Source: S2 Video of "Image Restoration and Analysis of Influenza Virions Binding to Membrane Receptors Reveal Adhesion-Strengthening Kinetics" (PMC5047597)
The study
The authors track single X31 influenza virions (H3N2) meeting artificial supported lipid bilayers in a microfluidic channel, and compare bilayers carrying different glycolipids. They also develop an image restoration method for dim particles in noisy videos.

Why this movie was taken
It is one of four original, unrestored movies, one per glycolipid. There are no cells. This bilayer contains 1 mol% GM1, a glycolipid with an α2,3-linked sialic acid in the internal position, plus 1% POPG and 98% POPC. The viral membrane is labelled with the lipophilic dye R18, so virions appear as white spots on a dark, grainy background with camera shot noise. TIRF microscopy (100x, 561 nm) lights only about 100 nm above the glass. Flow is stopped, pH 7, 25°C. Single panel, 512 x 512 pixels, about 82 µm high (0.16 µm per pixel). One frame per second (100 ms exposure), first 300 s; recording starts about 60 s after virus loading. Playback is 10x real time.

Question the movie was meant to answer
How often do virions bind to a GM1 bilayer, and how do they behave and how long do they stay there?

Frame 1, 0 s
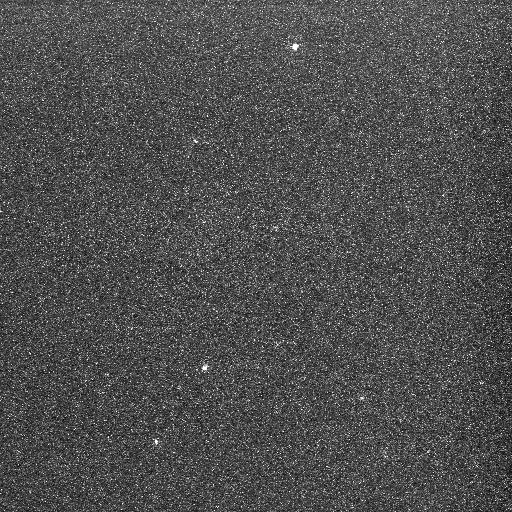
The system is a stripped-down model of influenza's first contact with a host membrane. X31 virions, each carrying hundreds of haemagglutinin (HA) trimers plus some neuraminidase, diffuse in still fluid above a lipid bilayer offering only GM1 as a candidate receptor. In other work, a single X31 HA site grips sialic acid only weakly, with millimolar affinity (about 2 mM for an α2,6-linked and 3 mM for an α2,3-linked sugar; PMC4358285), so a virion holds on by engaging many receptors at once. It can gather these because GM1 diffuses in fluid supported bilayers (about 1.8 µm²/s; PMC3828148). Neuraminidase may cut such links, although GM1's internal sialic acid resists many sialidases. The α2,3 linkage alone costs X31 little per site, so GM1 is a poor ligand, if it is one, probably because its sialic acid sits on an inner, branched sugar. At pH 7, HA should not be triggered for fusion, so the movie probes arrival, motion and residence time.

About a minute after loading, few virions are at the membrane: three clear R18 spots and a few fainter candidates near the noise, across a field roughly 82 µm wide. The brighter particles may carry more dye, be small aggregates or sit closer to the glass. A single frame cannot tell GM1-bound virions from brief visitors or particles stuck at bilayer defects; persistence and movement in later frames will help separate these.

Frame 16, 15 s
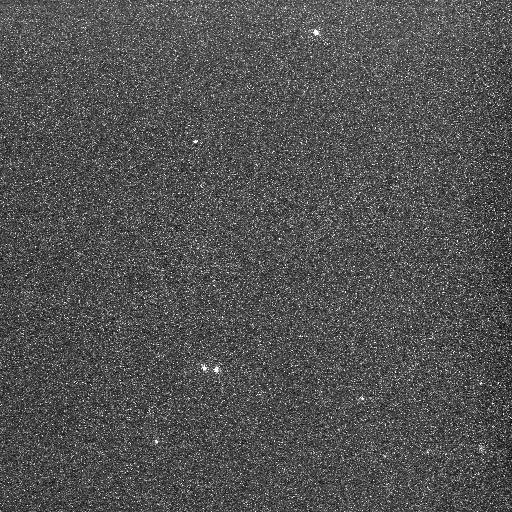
The virions at the membrane now separate by mobility. The bright one near the top edge stays visible while wandering irregularly at roughly 0.2 µm²/s, ending about 4 µm from its start. That is far slower than I'd expect for a free 100 nm particle, so something holds it weakly at the membrane: perhaps a few HA–GM1 contacts that move with the fluid lipids or break and re-form, or a non-specific attraction to the bilayer. At least four others stay put for the 15 s. They may be held by many receptors, or pinned at bilayer defects or bare glass, so staying put is not by itself evidence of GM1 binding.

By 8 s a second virion is visible beside the fixed one in the lower centre. It shifts from one side to above and then to the other, ending about 2 µm away, so the two are not firmly stuck together. Other particles appear at 5 and 12 s and are gone from those places a few seconds later, probably failed contacts or near-surface passers-by. Such visits add little to the bound population.

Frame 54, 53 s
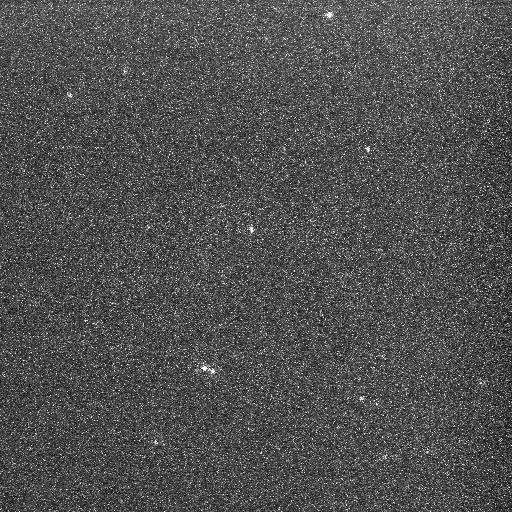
The most mobile virions now become trapped, and attachment elsewhere stays sparse. The companion in the lower-centre pair stops at about 17 s and keeps a steady gap of about 1.4 µm from its neighbour; the wanderer near the top edge stops abruptly at 26 s and holds that spot to 53 s. A gap of many virion diameters means that each member of the pair is probably held separately by the surface. Either virion may have recruited enough GM1 for its HA contacts to become multivalent, or met a bilayer defect; arrest alone cannot distinguish these.

One stationary particle in the upper part of the field persists to 22 s and is then gone; it was well above the noise until its last second, so it probably detached. Another, at upper right, lands at 38 s and keeps its place to 53 s, and three dimmer ones at upper left, left of centre and lower right settle between 35 and 42 s. A bright visitor at 40 s leaves within a second. A bright virion enters mid-field at 52 s and is still moving. Lasting arrivals are therefore few but steady, roughly one every several seconds at best.

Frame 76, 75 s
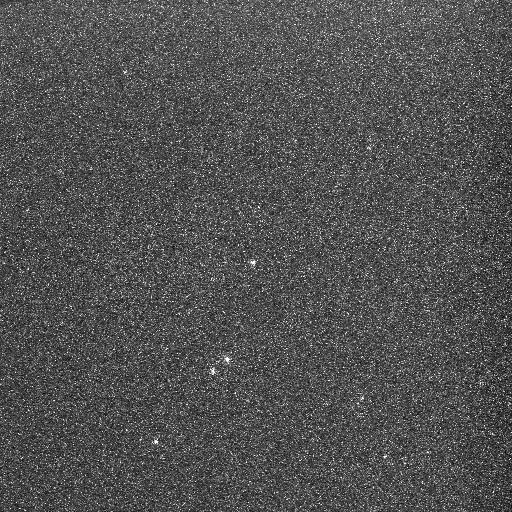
Trapped virions let go, including one that had been fixed from the start. The longer-held member of the lower-centre pair, motionless since 0 s, leaves its place between 68 and 69 s, brushes past its companion, which does not move, overlaps it at 71 s, and by 75 s lies about 3 µm away on the far side, wandering at roughly 0.3 µm²/s. The brighter of the two is the one that leaves. So a hold lasting over a minute can fail without releasing the virion from the membrane, and the two do not stick to each other. The virion near the top edge also moves off by 60 s, wanders a few µm and is missing at 74 s, having either crossed the field edge or detached.

The mid-field virion that arrived at 52 s stays and roams throughout at about 0.4 µm²/s, roughly ten times slower than expected for a free 100 nm particle. Such motion suits a few weak HA–GM1 contacts that drift with the lipids or turn over, but any weak, non-specific hold on the bilayer would look the same.

Several dimmer virions remain fixed, perhaps at defects; a brighter one at upper left at 53 s is a visitor gone within a second.

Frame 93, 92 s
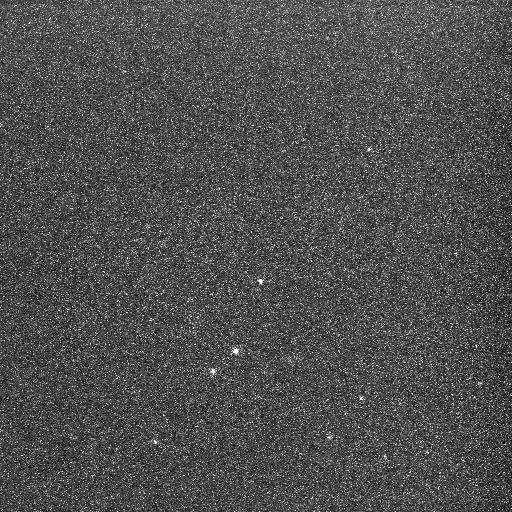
The virion that broke from the lower-centre pair has been caught again at a new place, so binding here alternates between roaming and arrest. It moves about 2 µm by 78 s, then holds the same spot to 92 s, roughly 5 µm from its former companion, which has not moved. Over 14 s, a particle roaming like the mid-field virion should drift several µm, so it is now pinned. A bilayer defect or exposed glass could do this. So could many receptors at once: in simulations of another virus, SV40, about 40 mobile GM1 molecules leave a virion virtually immobile (PMC3828148).

The mid-field virion roams at about 0.3 µm²/s until 89 s, with steps from under 1 to about 2 µm, then also comes to rest and does not move over the last few seconds.

The other established virions stay fixed, including the faint one left of centre that flickers near the noise. A compact particle at lower right appears only at 92 s and cannot yet be classed. No clear lasting arrival is seen, so the bound population does not grow.

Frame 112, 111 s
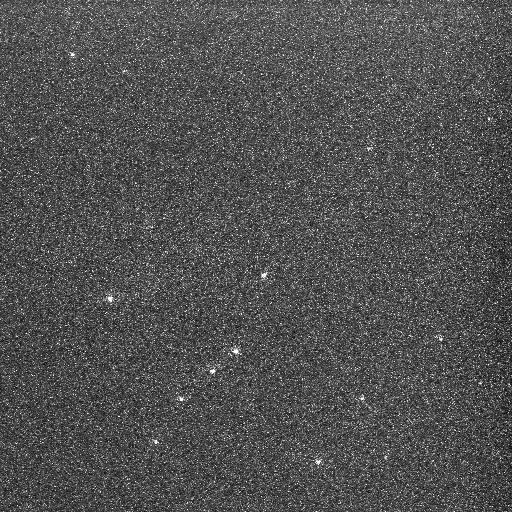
Attachment picks up: several virions reach the membrane and stay, in contrasting ways. A bright one appears on the left at 102 s and roams about 1 µm each second. Its roughly 0.3 µm²/s matches the earlier roamers and is far below free diffusion, suiting a weak, shifting hold such as a few HA–GM1 contacts. A dimmer one at right stays fixed from 95 to 111 s, and another, beyond the pair, is fixed from 107 s. Virions that stop from their first sighting may be landing on defects, though multivalent binding within a second would look the same.

The mid-field virion, which came to rest at about 90 s, holds still until 104 s, then creeps by about 1 µm or less per 3 s, so it too alternates between arrest and motion. The virion that broke from the pair has not moved since 78 s.

Failed contacts continue: particles seen at 92 and 95 s vanish within about 3 s. Newcomers near the top left, from 109 s, and near the right edge and bottom at 111 s cannot yet be classed.

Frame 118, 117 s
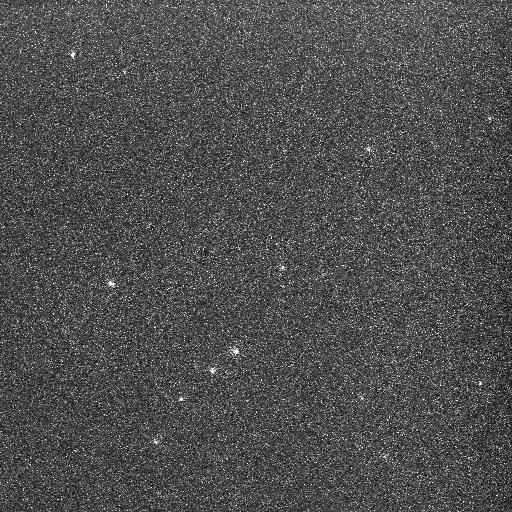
The two virions still unclassed at 111 s have taken opposite courses. The one near the top left has not moved, joining those that stop where they land, held by a defect or by rapid multivalent HA–GM1 binding. The bright one near the bottom shifts by about 0.7–0.8 µm each second, then vanishes between 113 and 114 s. Sudden loss of a bright, multi-dye particle argues for detachment over bleaching; a weak hold, by a few GM1 contacts or a non-specific one, slowed it briefly, then let go.

A dim fixed virion at right, the one present since 95 s, is also missing from 113 s, so even motionless attachment may be reversible.

The left virion keeps roaming at roughly 0.3 µm²/s. The mid-field one resumes its walk, covering about 3 µm by 115 s, then pauses again. Faint, smeared spots lasting one frame, as at 112 s, are probably nearly free virions blurred by their own diffusion. The virions of the lower-centre line stay fixed.

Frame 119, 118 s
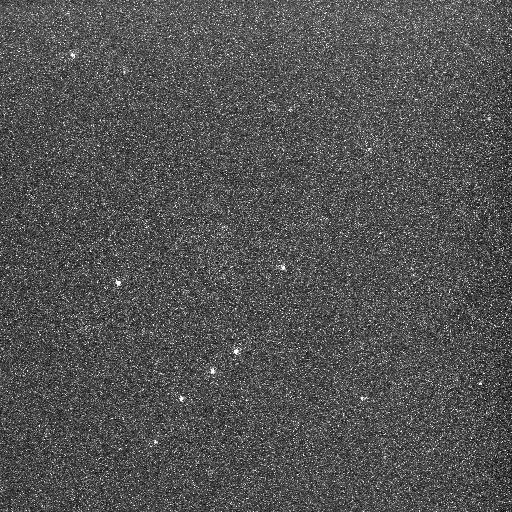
Over this second only the left virion clearly moves. It shifts about 1.3 µm sideways and stays bright, and a step of that size fits its earlier rate of roughly 0.3 µm²/s, so its hold on the membrane has probably not changed. A free 100 nm particle would typically leave the roughly 100 nm illuminated layer within milliseconds and smear by a micrometre or more during one exposure. This virion has instead been followed since 102 s and still forms a compact spot, so it is genuinely held near the bilayer. What holds it is less certain: a few HA–GM1 contacts would do, but in the study's companion movie on asialo-GM1, which lacks sialic acid, a few virions roam at a similar 0.4–0.5 µm²/s. A weak attraction that does not use sialic acid is therefore at least as likely.

The mid-field virion remains paused, and the virions of the lower-centre line and the one near the top left hold their places. A faint signal at lower right is no longer distinct, but it was too close to the noise to count as a detachment. I see no clear new attachment.

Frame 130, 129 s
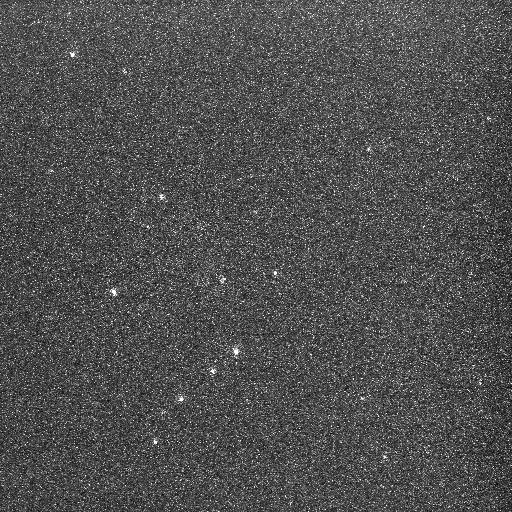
The two roaming virions now diverge. The left one keeps moving, with steps of about 0.7–1.9 µm every 2 s; followed second by second it still covers ground at roughly 0.3 µm²/s, so its hold has not visibly tightened. The mid-field virion moves back about 2 µm, then stops at 122 s and holds its place within about 0.1 µm to 129 s. Such a sudden stop from one second to the next means that it either met a defect or immobile patch or engaged many receptors within a second.

The dim virions at lower right and left of centre recur at one spot each over the same period. Both are the established faint ones, repeatedly lost in noise, rather than new arrivals. A bright virion above the left roamer and a fainter one mid-field appear only at 129 s, so they may be passing visitors. The lower-centre line and the one near the top left do not move.

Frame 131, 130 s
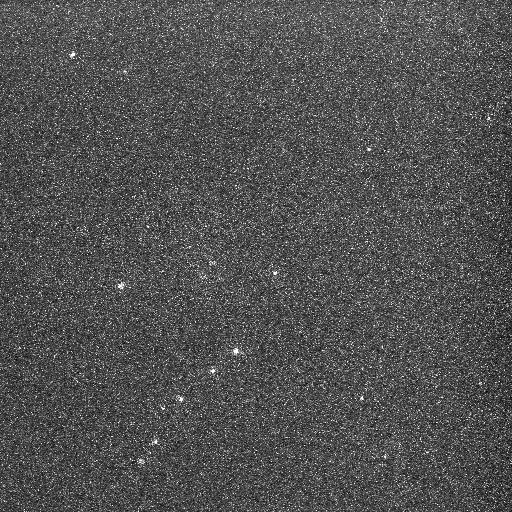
Brief contacts fail while the established virions hold on. The bright virion above the left roamer is gone after this single second. No comparable spot lies within several µm, so it probably left the illuminated layer. Its compact spot suggests it was slowed for at least the 100 ms exposure, perhaps by one or two HA–GM1 bonds that soon broke, or by brief non-specific contact.

The faint mid-field visitor has also left its place. Two dim, diffuse spots now lie about 3 µm away; either could be the same virion, moving nearly freely, or both could be new passers-by. Another diffuse spot near the lower end of the lower-centre line is too new to class.

The left roamer steps about 1.4 µm, as expected if it keeps its earlier rate of about 0.3 µm²/s, so it has not gained a lasting increase in its hold on the membrane. The mid-field virion that stopped at 122 s stays arrested, and the lower-centre line does not move.

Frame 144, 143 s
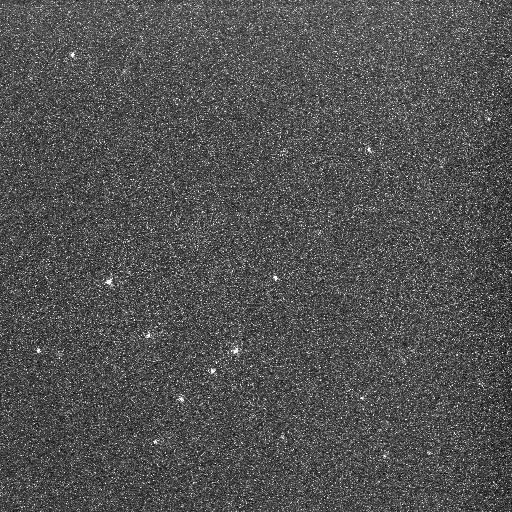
The bound population grows slightly, again by both routes. A new virion at lower left, faint and nearly still at 136 s and clear from 139 s, then roams in steps of roughly 0.6–1.4 µm, consistent with a weak, shifting hold. A dim virion beyond the lower-centre line stays fixed from 136 s. The established left roamer continues at about 0.2 µm²/s.

The mid-field virion hops 0.8 µm within one second, between 133 and 134 s, then holds its new spot within about 0.05 µm to 143 s. A stop–hop–stop across several virion diameters suits release from one local hold and capture by another; turnover of freely diffusing GM1 should not leave such sharp resting points.

In the lower-centre line, four virions stay fixed while a faint one among them shifts about 1 µm every 2 s and is missing by 136 s, probably detached. Fixed virions in a row could mark a scratch in the bilayer, which would be trapping rather than receptor binding. Diffuse visitors, as near the left edge at 139 s, remain brief; one below the left roamer at 143 s is too new to class.

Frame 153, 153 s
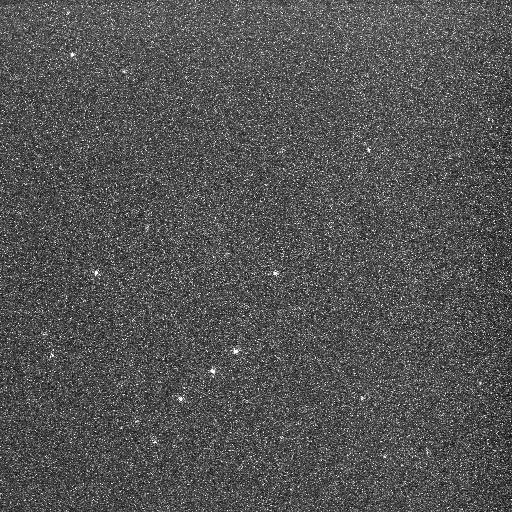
The mid-field virion lets go and returns to a spot it had held before. It keeps its 134 s hold to 147 s, is about 2 µm away at 149 s, and by 151 s rests within 0.1 µm of the place it occupied from 122 to 133 s, where it stays to 153 s. Coming back so exactly after a free excursion means that the hold belongs to that point of the surface, a bilayer defect or an immobile receptor patch, rather than to GM1 drifting in a fluid bilayer.

The left roamer keeps walking, now at roughly 0.1 µm²/s, slower than the 0.3 of half a minute ago; a tighter hold would do this, though ten steps leave wide error. The lower-left virion also roams, and by 152 s rests about 2 µm away; one apparent step of over 3 µm may be a mix-up with a neighbour. A faint newcomer by the lower-centre line drifts about 1 µm or less per step from 146 s, while the line's four members do not move.

Near the top left, the long-standing dim virion flickers at its own spot. The visitor below the left roamer is gone by 144 s, and others, at 148 and 149 s, leave within 2 s.

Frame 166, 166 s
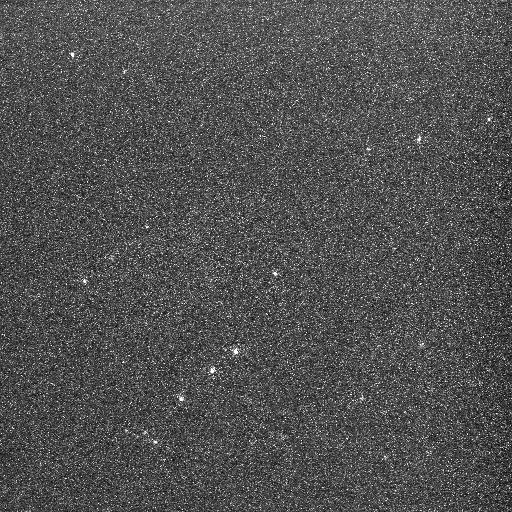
One roamer comes to rest and a bright virion arrives already arrested. The left roamer creeps at about 0.1 µm²/s or less to 160 s, makes one 1.2 µm step, and stops by 164 s. Its R18 signal falls by about a third at that last step and stays lower, so it may have shed part of a small aggregate or, less likely, been replaced by another virion in the one-second gap. Slowing before stopping suits added HA–GM1 contacts; the sharp final halt suits a local trap.

At upper right a bright virion appears at 159 s and does not move afterwards; a fainter one nearer the right edge, already there, keeps its spot. Stopping where first seen fits capture at bilayer defects, but binding to many receptors can be faster than a frame, so rapid multivalent HA–GM1 binding remains possible. The lower-left virion holds still to 157 s and is lost by 159 s, probably detached, though its R18 signal was already near the noise.

The mid-field virion and the lower-centre line stay fixed. Near the line's lower end, two faint particles at 166 s are too new to class.

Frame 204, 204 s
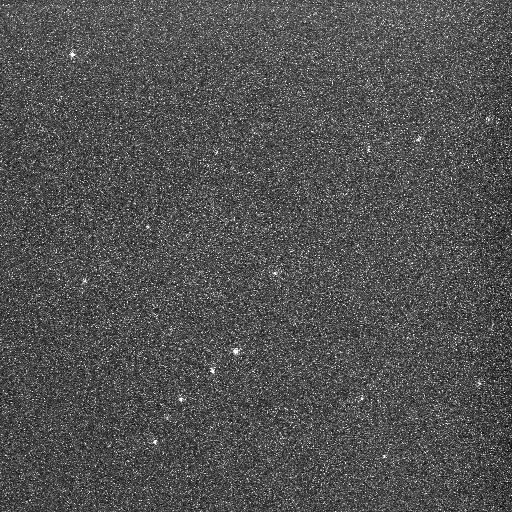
The membrane now holds almost only arrested virions, and its slow roamers have stopped. The left roamer stays within about 0.2 µm of its 166 s position through 204 s. At 0.05 µm²/s it should have drifted nearly 3 µm, so it has come to rest rather than just dragging more HA–GM1 contacts. The mid-field virion does not leave its re-occupied spot, its longest halt so far, and the lower-centre line does not move. Such tight arrest suits defects or locally immobile GM1, but very many mobile contacts could also do it, as simulated for SV40 on 1 mol% GM1 (PMC3828148).

A new virion above mid-field is fixed from about 195 s, and one or two at the noise limit settle nearby in time. The dim one near the top left, held since about 36 s, is lost at about 183 s after keeping its R18 signal to the end, which fits detachment after well over two minutes. The line's faint 166 s newcomers did not stay. Bright visitors at 171–172 s, right of the line, and at 179 s, beside the mid-field virion, are soon gone; if they are one virion, it covered 10 µm at near-free speed.

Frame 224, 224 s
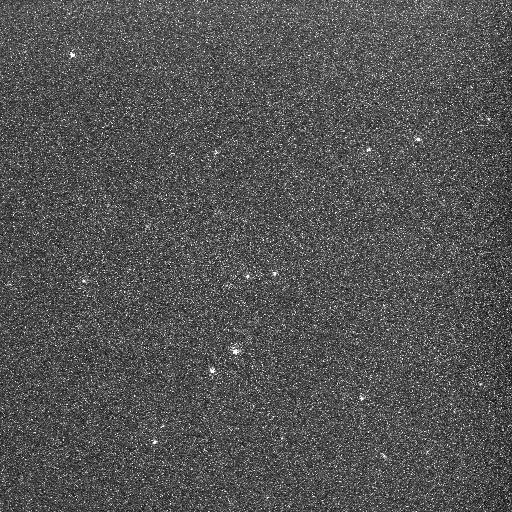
Long arrest proves reversible: the third of the four bright virions in the lower-centre line, fixed since about 107 s, disappears between 219 and 220 s. Its R18 signal was undiminished to the last second and other fixed virions have not dimmed appreciably, so it detached rather than bleached. Fusion would spread R18 into the bilayer, but the surroundings drop straight to background with no cloud, and pH 7 makes fusion unlikely. After nearly two minutes the last HA–GM1 contacts may have let go together, or a defect's grip may have failed; neuraminidase is a weaker candidate, because GM1's internal sialic acid resists many sialidases.

The other three stay put. A fainter particle beside them shifts 0.8 µm by 207 s, holds to 217 s, then a similar spot lies about 1.7 µm away at 224 s, perhaps the same virion hopping between weak holds.

At the left edge, a newcomer lingers from about 215 s, shifting by under 1 µm at a time. A compact virion beside the still-arrested mid-field one appears only at 224 s, too new to class. The former left roamer remains stopped.

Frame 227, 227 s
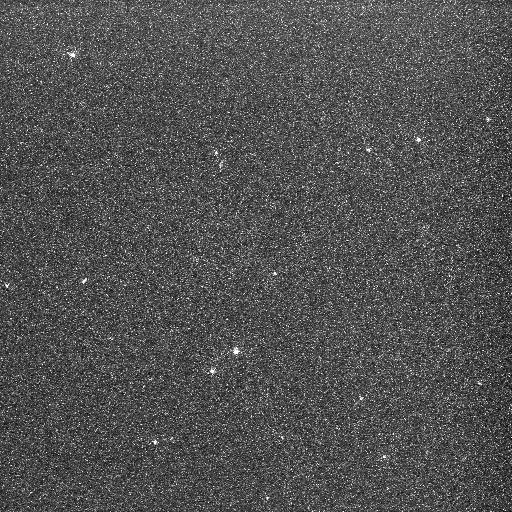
The compact virion beside the mid-field one at 224 s was a visitor: it is gone by 225 s, having left the lit layer or moved off too fast to image. Its neighbour does not move, so the visitor did not join whatever holds that virion, whether a defect or local GM1. A bright spot in the upper half at 225 s is also lost within a second, so brief encounters still outnumber captures.

One weakly held virion is roaming near the lower end of the lower-centre line. It moves about 1.7 µm over 2 s and another 1 µm in the next second, roughly 0.3 µm²/s as in earlier roamers, again suiting a few HA–GM1 contacts that drift or turn over. The fixed virion beside it stays put, so the two do not share one grip.

The left-edge newcomer is faint or missing, then clear again at 227 s about 1 µm from where it was, so it has probably not detached. A smeared spot beneath the fixed virion above mid-field is too new to class.

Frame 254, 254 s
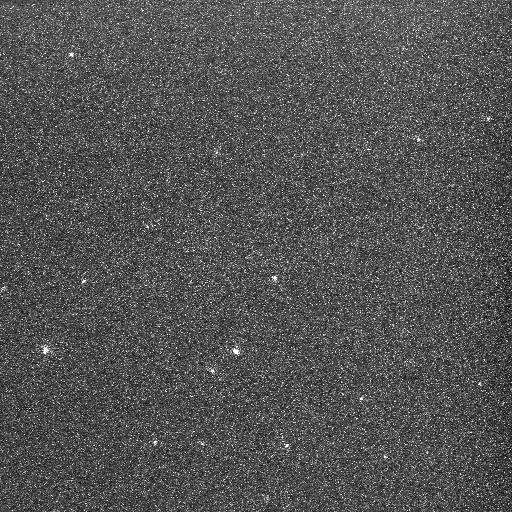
The longest arrest of a mobile virion ends in a hop, not a detachment. The mid-field virion keeps its place to 247 s, jumps 0.8 µm within a second, and then rests within 0.1 µm of the other spot it had used a hundred seconds earlier, from 134 to 147 s. It is therefore shuttling between two fixed holds in the surface. The distance is many virion diameters, so it must let go and be caught again; holds that stay in place for minutes argue for defects or immobile receptor patches rather than drifting GM1. The former left roamer and the line's three virions stay fixed.

The left-edge virion, wandering by up to a µm or so at a time since about 215 s, comes to rest at 229 s and stays. Another virion is captured at the bottom: from 239 s it holds a spot about 1.4 µm from a dim fixed one, and both are visible at 245 s, so this is a second landing rather than a hop. Left of centre, the dim fixed virion is clear at 231 s.

At upper right the fixed virions all keep their places, one of them flickering near the noise. A bright visitor at 241 s is gone by 245 s; another at lower left, moving about 2 µm over two seconds to 254 s, cannot yet be classed.

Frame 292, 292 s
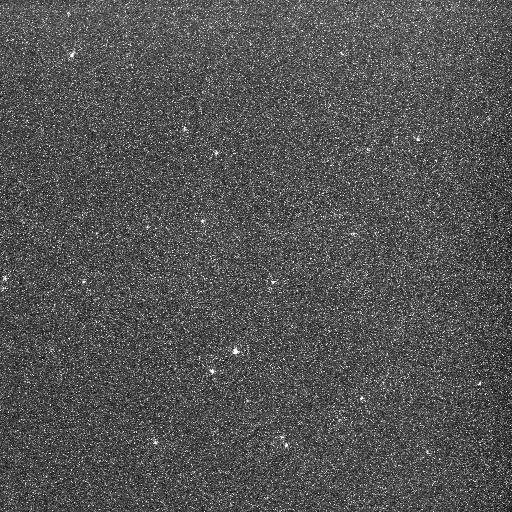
The membrane gains a few more arrested virions, by both roaming and direct landing. In the upper field above and left of the mid-field virion, a faint particle loiters from about 265 s, moving 1–2 µm a second, and comes to rest at 277 s: probably one virion, weakly held and then caught. Nearer mid-field another is motionless from its first appearance at 285 s, with no visible approach. Arrest after a walk and arrest on landing thus both occur, and either could be a defect or many contacts forming within a second. Near the bottom, two virions about 1.4 µm apart persist together.

The mid-field virion leaves its spot briefly at 277–278 s, returns, then moves 0.7 µm at 281 s to a third resting place and stays to 292 s: again a move between nearby holds, without detachment. The former left roamer and the lower-centre line remain fixed.

Losses continue. The bright lower-left visitor is gone by 260 s. A dim virion at lower right, fixed since the start, disappears between 287 and 288 s with no earlier dimming, so it probably detached after nearly five minutes. The one nearest the right edge keeps its place. A second left-edge spot at 292 s is too new to class.

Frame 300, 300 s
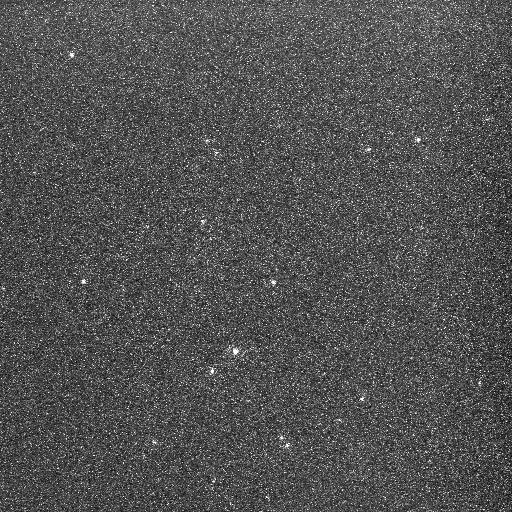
An arrested virion has been released and roams again. The upper-field virion that had been still for about 15 s leaves its spot after 292 s and takes steps of about 1.1–2.3 µm every 1–2 s. That gives roughly 0.7–0.8 µm²/s, about twice the earlier roamers, though six steps leave wide error. It suits a very weak hold, by very few HA–GM1 contacts or by none that need sialic acid. It ends about 2.4 µm from a fixed virion, which does not move.

The former left roamer, the mid-field virion, the lower-centre line and the bottom pair stay put. One left-edge spot recurs in place; the other is soon gone. A dim virion right of mid-field flickers near the noise but recurs at its spot to 298 s.

After five minutes, about 18 compact virions are distinct, against seven at the start. Arrivals outpace losses only slowly, fewer than three net per minute across the field, which fits GM1 as a poor X31 ligand, and many lasting stays may reflect defects rather than receptor binding.

